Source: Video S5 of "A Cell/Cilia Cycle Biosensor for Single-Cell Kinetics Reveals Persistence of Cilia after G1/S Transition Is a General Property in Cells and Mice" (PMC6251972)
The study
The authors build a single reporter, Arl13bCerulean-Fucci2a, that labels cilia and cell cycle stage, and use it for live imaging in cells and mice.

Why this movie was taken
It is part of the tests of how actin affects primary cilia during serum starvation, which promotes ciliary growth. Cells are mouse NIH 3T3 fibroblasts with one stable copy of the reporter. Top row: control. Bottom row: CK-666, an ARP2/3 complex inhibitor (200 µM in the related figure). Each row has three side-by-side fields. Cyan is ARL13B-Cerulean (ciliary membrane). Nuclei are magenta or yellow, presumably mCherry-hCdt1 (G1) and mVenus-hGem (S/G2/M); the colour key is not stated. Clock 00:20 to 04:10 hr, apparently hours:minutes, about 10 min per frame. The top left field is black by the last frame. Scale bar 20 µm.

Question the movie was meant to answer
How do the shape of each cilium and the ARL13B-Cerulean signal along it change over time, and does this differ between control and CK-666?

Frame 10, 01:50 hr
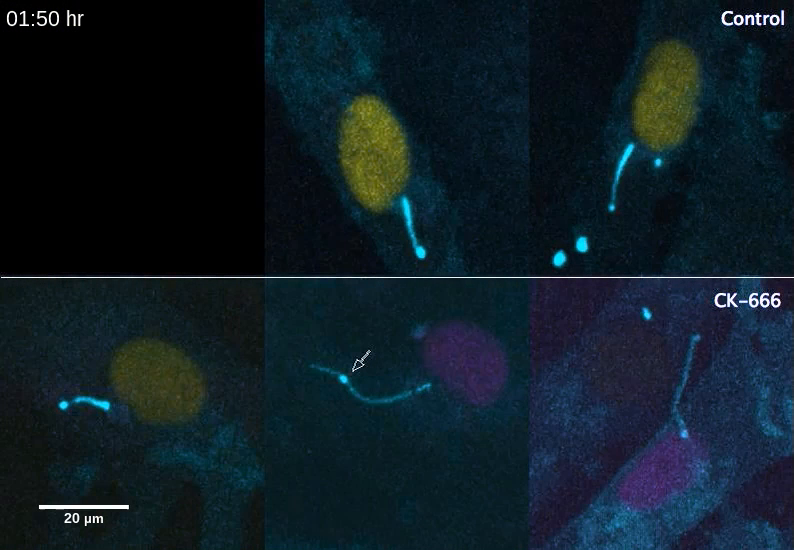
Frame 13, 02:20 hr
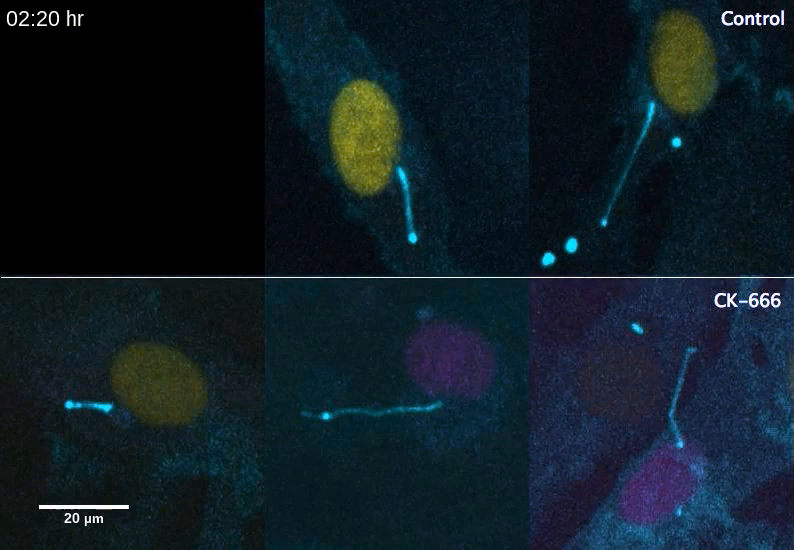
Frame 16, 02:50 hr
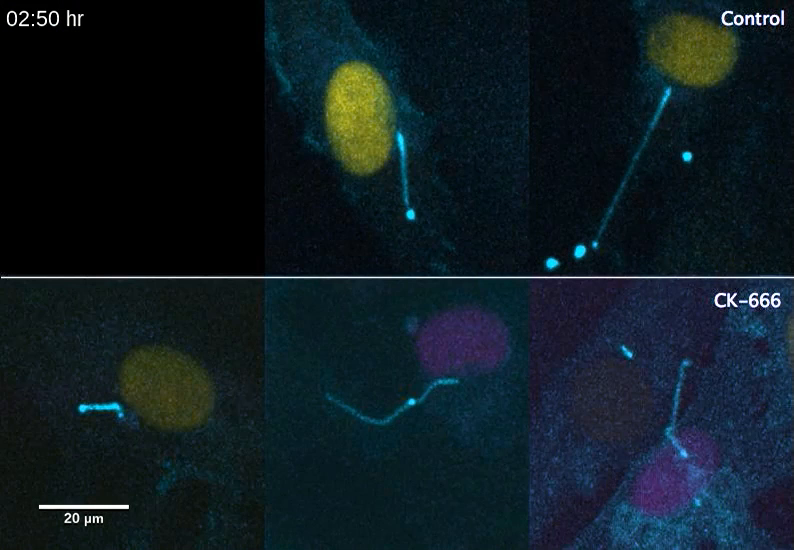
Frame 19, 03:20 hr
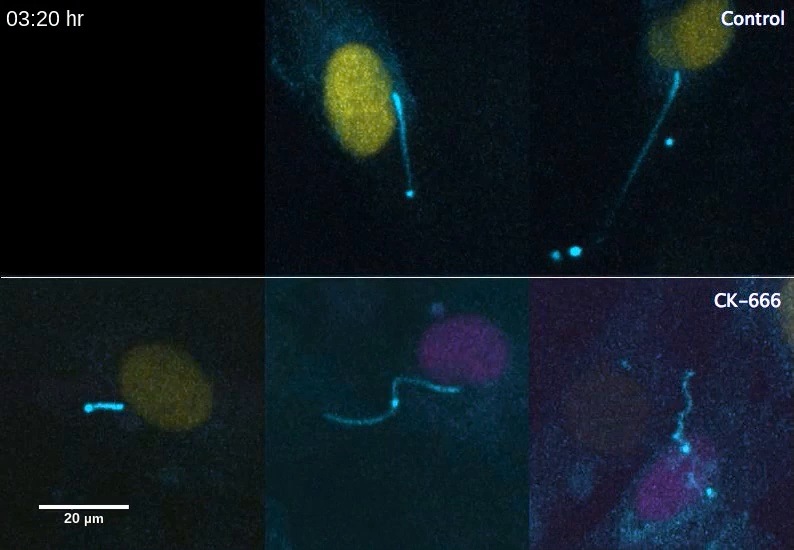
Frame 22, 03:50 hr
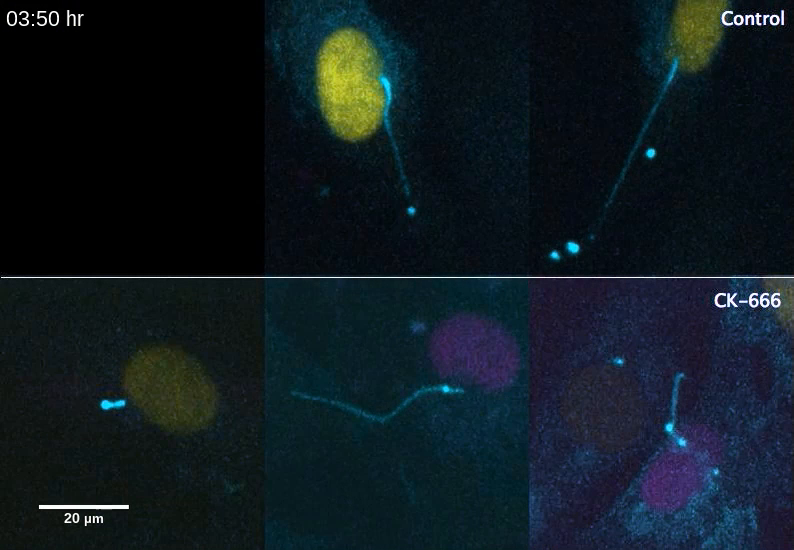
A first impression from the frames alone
A lengthening ciliary tip advances toward two ARL13B-rich bodies, then parks beside them while its base keeps retreating. Seen: the cilium tip closes on the nearer ARL13B-rich body from roughly 10 µm at 2:10 to about 4-5 µm by 2:50. It then stays almost fixed beside the pair to the end, while the base follows the nucleus away and the shaft reaches about 45 µm. The cilium and bodies lie nearly on one line throughout. Inference: the tip may have adhered to a neighbour's surface, matrix, or short cilia or ciliary remnants, so the migrating cell pulls out a membrane tether. A dim membrane thread between tip and bodies is possible but not visible. An anchored cilium under load would be a mechanical link between a moving cell and a fixed point, which the notes treat only as generic tip drag.

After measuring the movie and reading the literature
One cilium lengthens between retreating base and parked tip
In one control mouse fibroblast the cilium lengthened about fourfold, to roughly 45 µm, as its base moved off with the nucleus and its tip crept outward and then stayed near two bright bodies; nothing seen joins the tip to those bodies, and whether the cilium was pulled or grew is untested.

What cannot be tested comes first. The movie has no depth data, axoneme label, basal-body label, stage reference or cut, so tension, adhesion and the nature of the dim shaft are inference.

As a fibroblast moves, its cilium normally travels with it. In 1 control cell the cilium instead lengthens from 11.6 to 45.3 µm between frames 9 and 24, about twice the longest the authors report, 21.4 µm. Its tip comes from about 10 to 3.9 µm from the nearer ARL13B body, then stays 4-6 µm away, moving 1.2 µm net. That much of the first reader's account is right.

Two parts are not. The bodies lie off the shaft's line, by 43-59 degrees late in the movie. Most lengthening comes before parking: the base moves 18.7 µm before frame 16 and 6.6 µm after. No thread joins tip and bodies above background.

Is it pulled or growing? For pulling: base motion supplies 24.4 of the 33.7 µm gained, and total ARL13B stays near 45-55 thousand units while signal per micron falls from 3916 to 1137. Saturation and bleaching make this approximate. Against a fixed anchor: in frames 12-16 the tip itself moves 5.7 µm outward, half the gain then, and length steps do not follow base steps. A moving neighbour, gliding or growth must contribute.

The middle control cilium is a mixed witness. It lengthens from 9.7 to 28.8 µm as its base leaves, with no bodies near, so bodies are not required for lengthening. But its tip is dragged 10.8 µm rather than parked, its signal rises from 56 to 84 thousand and then falls to 41 thousand, and its length steps hardly follow base steps (r=0.15). So lengthening with a leaving base is 2 of 2 long-followed control cilia; a parked tip and near-constant signal are 1 of 2. In other movies, 1 of 3 shows a cilium lengthening as its ends part (by eye) and none shows parking beside bodies.

The source paper does not describe this. Figure 4, the only main figure of this experiment, shows other cells, and neither supplement adds to it. The nearest paper I opened, PMC3541541, reports lasting adhesion between epithelial cilia; PMC6699714 mentions deformation by the substrate. What is left as new is one very long fibroblast cilium whose tip stops as its base leaves. I give drawing-out against a held or slowed tip about 50%, tip growth as main cause about 25%, and the bodies as the anchor about 10%.

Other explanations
1. Growth or outward extension at the tip. For: outward tip motion f12-16; middle signal rises by half (f7-20); serum starvation and ARL13B overexpression favour length. Against: in the right cilium total signal is about flat over a near fourfold gain; 27 µm in 70 min is very fast. About 0.25.
2. Specific tip-body adhesion or thread. For: arrest beside the bodies; some shared steps. Against: 40-59 deg off axis late, no thread, 4-6 µm gap, similar lengthening without bodies. About 0.1.
3. Viscous lag with no hold point. For: the middle tip is pulled part way. Against: the right tip stays near-fixed for 80 min. About 0.1, more likely for the middle cilium.
4. Tilt or focus: an upright cilium lying down. For: early hook, middle cilium comes into focus in f3-6, no depth data. Against: base translation is real and 45 µm would need a cilium already that long. About 0.1.
5. Display, bleaching, jitter: affect intensity and 1-2 µm steps, not a 30 µm change. Below 0.05.

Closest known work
Nearest opened: PMC3541541 (by keyword): MDCK primary cilia form lasting glycoprotein-dependent cilia-cilia adhesions, starting with a tip-to-shaft contact. Same: a ciliary tip can adhere. Differs: real contact, epithelial cells, no several-fold lengthening in the passages read. Left as new: one fibroblast cilium reaching about 45 µm as its base leaves and its tip stops.
PMC6699714 (by keyword): excludes basal cilia because of 'deformations ... by interactions with the culture substrate'. Same: substrate deforms cultured cilia. Differs: no elongation measured.
Abstract only, not opened: PMC3555806 (cilium-matrix links); PMC5561127 (axons lengthen as cell bodies leave attached tips), same geometry in another organelle; PMC3539729 (cilium pulled into an electrode).

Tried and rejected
Tip-body thread: none above background. Collinearity: fails from f13. Coupled steps: suggestive, few, no stage reference. Background registration for stage drift: unusable on real frames. Base steps against length steps: 0.80 in the right cilium (partly built in), 0.00 in f12-16, 0.15 in the middle one; length followed tip steps better in the middle (0.74). Middle tracking in a check clipped the base from f17; lengths replaced by hand-read ends. The bright proximal length (about 7-8.5 µm in f10-11 and f17-24) jumped to the tip spot in f12-16 and is not established for the middle cilium. mmc5 tracking failed and its numbers are not used. CK-666 left cell: nucleus moves toward the tip side and the cilium shortens 12.0 to 9.0 µm in f1-7 and to 5.2 µm by f24; no clean test. Ten searches found no cell-driven several-fold lengthening of a primary cilium.

